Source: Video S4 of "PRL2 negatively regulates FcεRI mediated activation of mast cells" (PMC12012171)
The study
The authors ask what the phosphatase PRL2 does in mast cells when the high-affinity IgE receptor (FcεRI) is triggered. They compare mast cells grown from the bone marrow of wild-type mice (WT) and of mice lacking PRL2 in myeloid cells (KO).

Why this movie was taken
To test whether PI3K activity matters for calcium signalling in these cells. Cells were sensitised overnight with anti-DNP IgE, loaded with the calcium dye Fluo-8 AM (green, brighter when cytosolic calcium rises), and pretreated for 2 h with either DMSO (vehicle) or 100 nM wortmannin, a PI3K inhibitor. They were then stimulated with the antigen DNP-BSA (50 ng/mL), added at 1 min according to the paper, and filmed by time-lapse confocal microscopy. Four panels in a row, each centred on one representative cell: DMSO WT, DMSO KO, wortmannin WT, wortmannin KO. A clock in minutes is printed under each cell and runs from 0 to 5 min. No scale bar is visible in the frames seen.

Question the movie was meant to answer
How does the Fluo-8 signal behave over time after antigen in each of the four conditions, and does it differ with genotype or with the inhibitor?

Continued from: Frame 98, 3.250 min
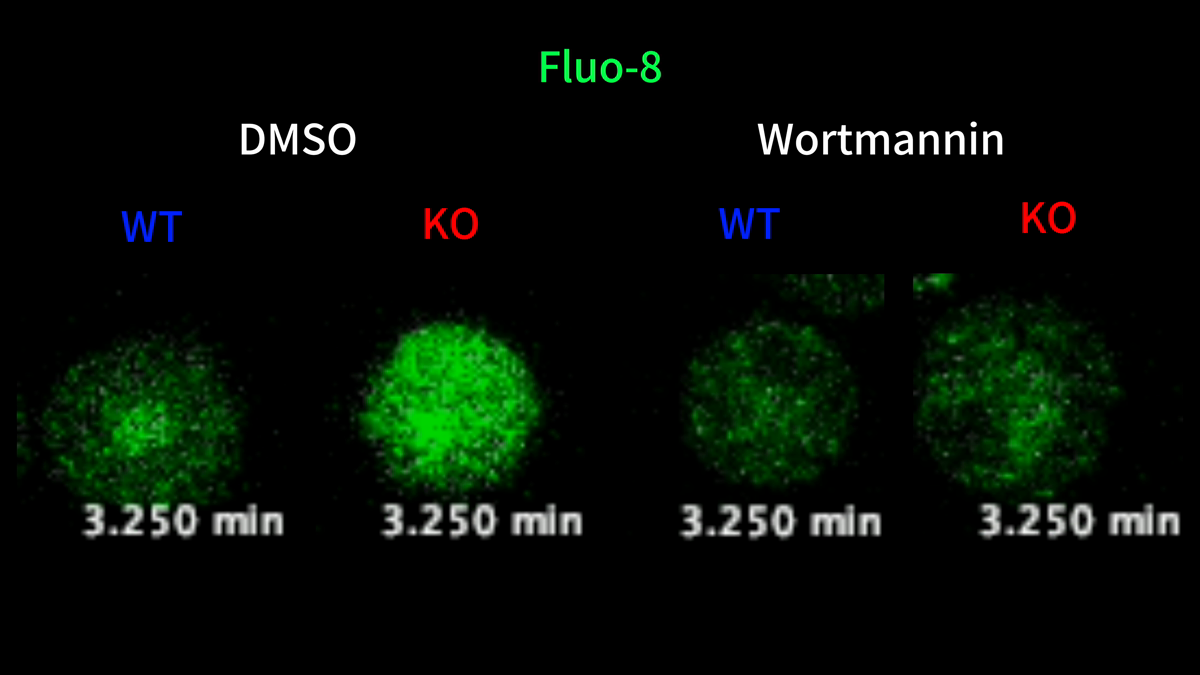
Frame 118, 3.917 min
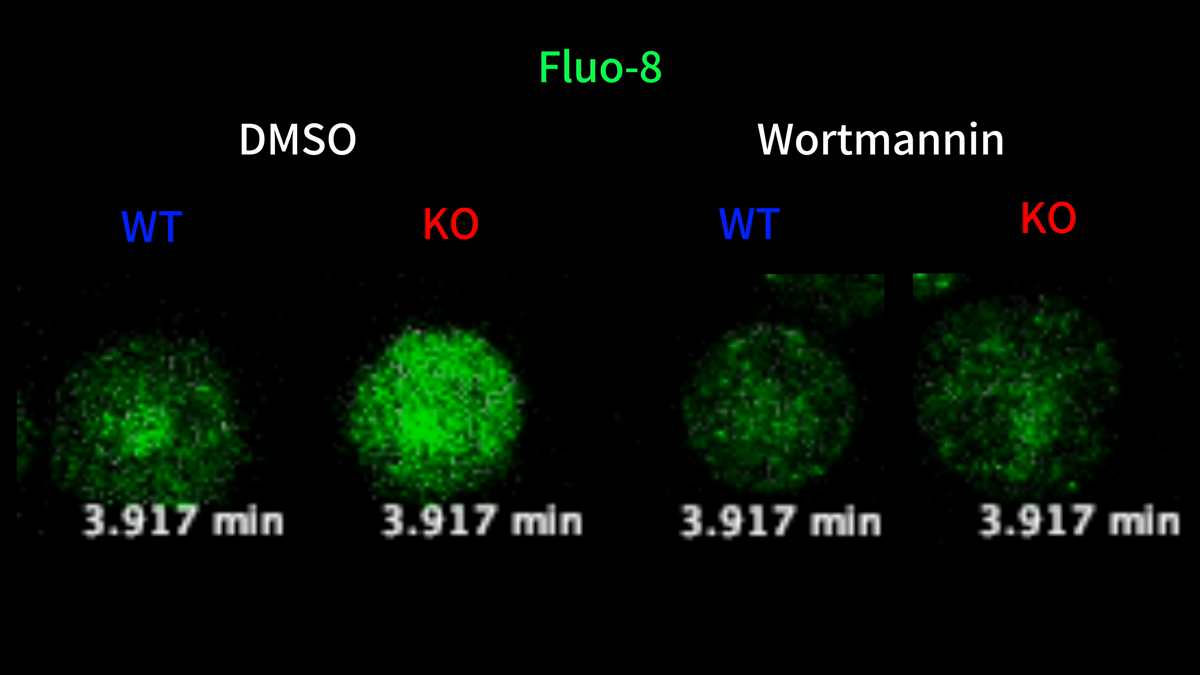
The vehicle-treated KO cell keeps its calcium well above rest almost three minutes after antigen, but the level sags slowly. Fluo-8 eases from about 3.2 to 2.9 times rest, mostly by about 3.58 min, with a brief bump at 3.667 min, and the dye-rich patch stands out more as its surroundings fade. This small loss over tens of seconds contrasts with the roughly 5-second upstrokes seen earlier. Removal by pumps and mitochondria is probably slightly ahead of a continuing Orai1 supply, perhaps as IP3 production wanes or calcium partly inactivates the channels. Bleaching could explain a drift this small, and the single bump adds little to the case for oscillation.

The vehicle WT cell holds a steadier plateau at roughly 1.6 to 1.7 times rest. Its response is therefore lasting, with persistent Orai1 entry again the likeliest support, and the contrast with KO is one of strength rather than presence.

The wortmannin KO cell has returned to within a few per cent of rest, and the wortmannin WT cell only flickers near it. No delayed response has appeared, so PI3K inhibition is now associated with loss of the plateau in WT as well as KO.

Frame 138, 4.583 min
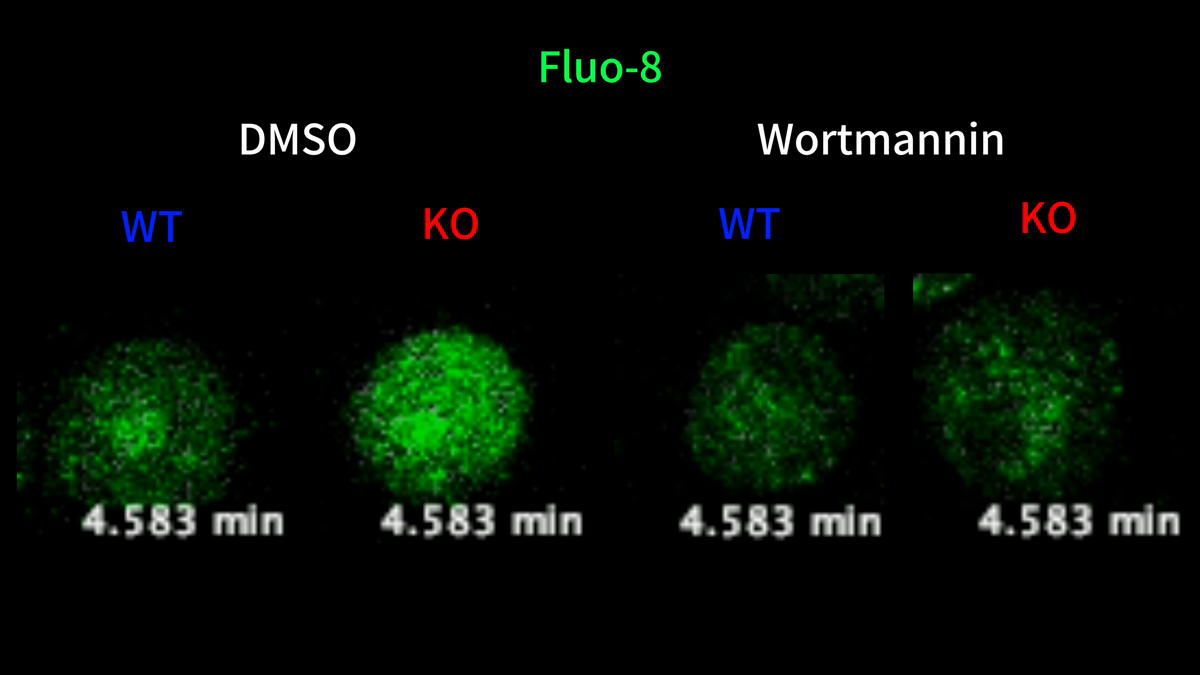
The vehicle-treated KO cell still holds calcium well above rest about three and a half minutes after antigen, but steps down to a lower level. Fluo-8 stays near 2.9 to 3.0 times rest until 4.167 min, drops by about a tenth within 5 seconds at 4.25 min, then stays near 2.6 times rest with the dye-rich patch standing out. The step is too quick for bleaching alone, so removal has probably overtaken supply briefly before a new balance formed, although the cell's slight drift may contribute. No upstroke like that near 2.9 min follows. Continuing Orai1 entry probably still offsets most of the pumping, with store release contributing less as IP3 production wanes.

The vehicle WT cell keeps its plateau, easing to about one and a half times rest, so both vehicle cells still sustain a signal. The two wortmannin-treated cells stay near rest; bright specks in the KO one come and go without spreading, so they are not a late response. The inhibitor contrast therefore holds in both genotypes, and the genotype contrast under vehicle is the height of the plateau.

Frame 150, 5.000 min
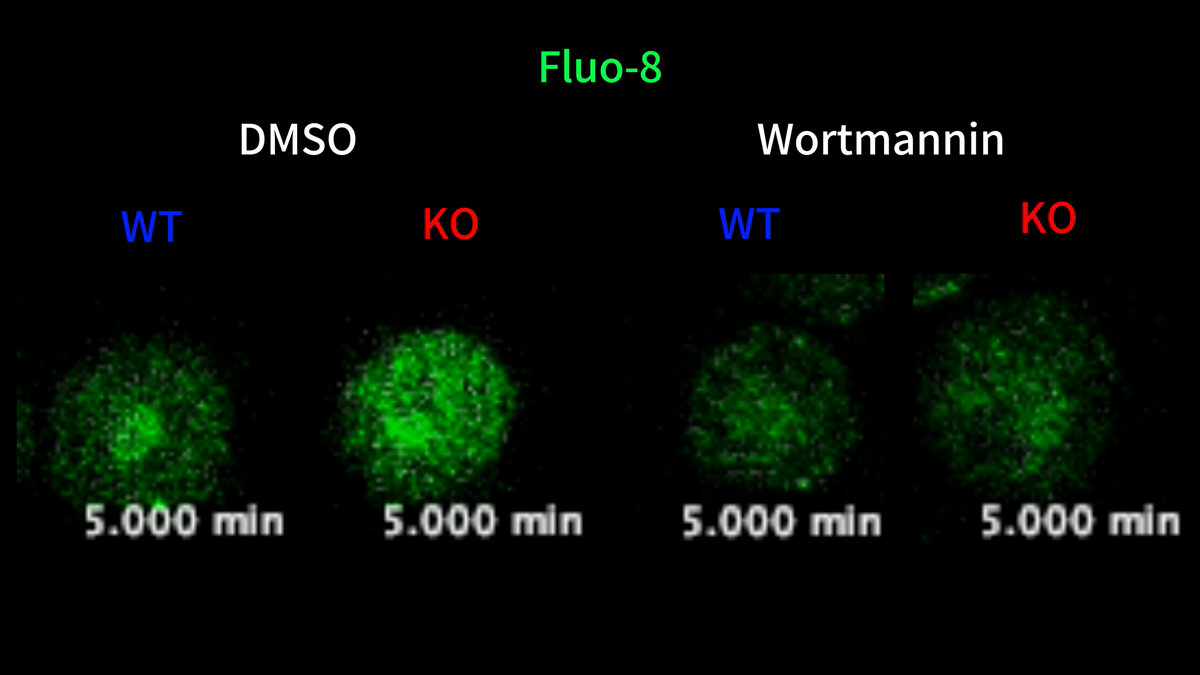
The vehicle-treated KO cell ends the recording with calcium still above rest, four minutes after antigen, but it loses ground in the last 10 seconds. Fluo-8 rises slightly at 4.75 and 4.833 min, then falls from about 2.8 to 2.3 times rest by 5.000 min, and darker areas reopen around the dye-rich patch. Bleaching alone is an unlikely cause of so quick a fall. Pumping has probably overtaken Orai1 entry again, although focus may contribute. The movie stops too soon to tell another trough from shutdown.

The vehicle WT cell also ends about one and a half times above its resting signal, while both wortmannin-treated cells are at rest. Over the whole movie, both vehicle cells respond quickly and lastingly, KO more strongly; the inhibited cells show at most small rises that fade. This fits PRL2 restraining, and PI3K supporting, the calcium signal, but not one fixed mechanism. In other bone-marrow mast cells, this wortmannin dose left Btk and PLCγ phosphorylation intact [PMC6195619]; in cancer cells PRL2 lowers PTEN [PMC13305820], so its loss would be expected to weaken PI3K signalling. Each condition is one cell, and wortmannin can hit other kinases.

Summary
Antigen crosslinks IgE-loaded FcεRI on mast cells. In mast cells generally, Lyn and Syk then activate PLCγ; IP3 empties ER calcium and STIM1 opens Orai1 for sustained entry. PI3K can reinforce this through PIP3. All four cells kept low, fairly steady Fluo-8 before antigen at 1 min. The vehicle KO cell jumped to about three times rest between 1.167 and 1.250 min. It partly fell by 1.667, recovered by 2.167, dipped at 2.417, matched its first peak at 2.500, fell by 2.833 and recovered by 2.917 min. It then sagged, stepping down at 4.25 and again after 4.833 min, but ended at about 2.3 times rest. The vehicle WT cell jumped to about 1.9 times rest at 1.333 min, rose again at 2.333–2.417 min and held a plateau of roughly 1.5–1.7 times rest to the end. The abrupt starts fit regenerative IP3-receptor release, and the plateaus fit Orai1 entry nearly matched by pumps, although Fluo-8 cannot separate the sources. The wortmannin WT cell showed a small rise, up to about 30%, at 1.500–1.75 min. The wortmannin KO cell rose by about 25–30% at 1.333–1.5 min and drifted back to rest by about 3.9 min.

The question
The movie largely answers this for these four cells. With vehicle, both genotypes respond fast and lastingly; KO is about 5 seconds earlier, which means little, and clearly stronger relative to its own baseline (compare 0.000 with 1.333, 2.500 and 5.000 min). With wortmannin, both rises are small and fade, so the inhibitor removes most of the response in WT as well as KO, and the genotype difference in peak size largely disappears. This fits PI3K supporting the signal and PRL2 restraining it. In the study's companion movie without inhibitor, the WT cell peaks about as high as KO relative to baseline but sags further, so how genotype affects peak size may vary between cells. One cell per condition, unknown dye loading and near-saturated KO display limit quantification. Wortmannin's other targets leave PI3K's specific role unproven, and in other bone-marrow mast cells this dose did not reduce Btk or PLCγ phosphorylation [PMC6195619].

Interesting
1. The vehicle KO cell's calcium falls and quickly recovers while elevated, most clearly at 2.417–2.500 and 2.833–2.917 min. Store refilling and re-release, or fluctuating Orai1 entry, could cause this. I am confident of the recoveries, but not of regular oscillation; oscillations are well known in antigen-stimulated RBL mast cells [PMC4133723]. Longer recordings of many cells with an ER calcium sensor, calcium-free medium or Orai1 block would test it.

2. The wortmannin cells' small rises, at 1.333–1.5 min in KO and 1.5–1.75 min in WT, suggest some release survives PI3K inhibition while the plateau does not. Confidence is moderate to low, because focus could contribute and the KO cell's outline was broadening, mostly before or around antigen addition. Many cells, a ratiometric sensor and calcium-free medium would separate release from entry.

3. The vehicle WT cell's central patch is present before antigen and persists at 1.333, 2.833 and 5.000 min, brightening with the rest of the cell. Dye-rich cytoplasm or organelles are likelier than a sustained local calcium signal, with moderate confidence. Organelle markers and a ratiometric cytosolic sensor could separate these.

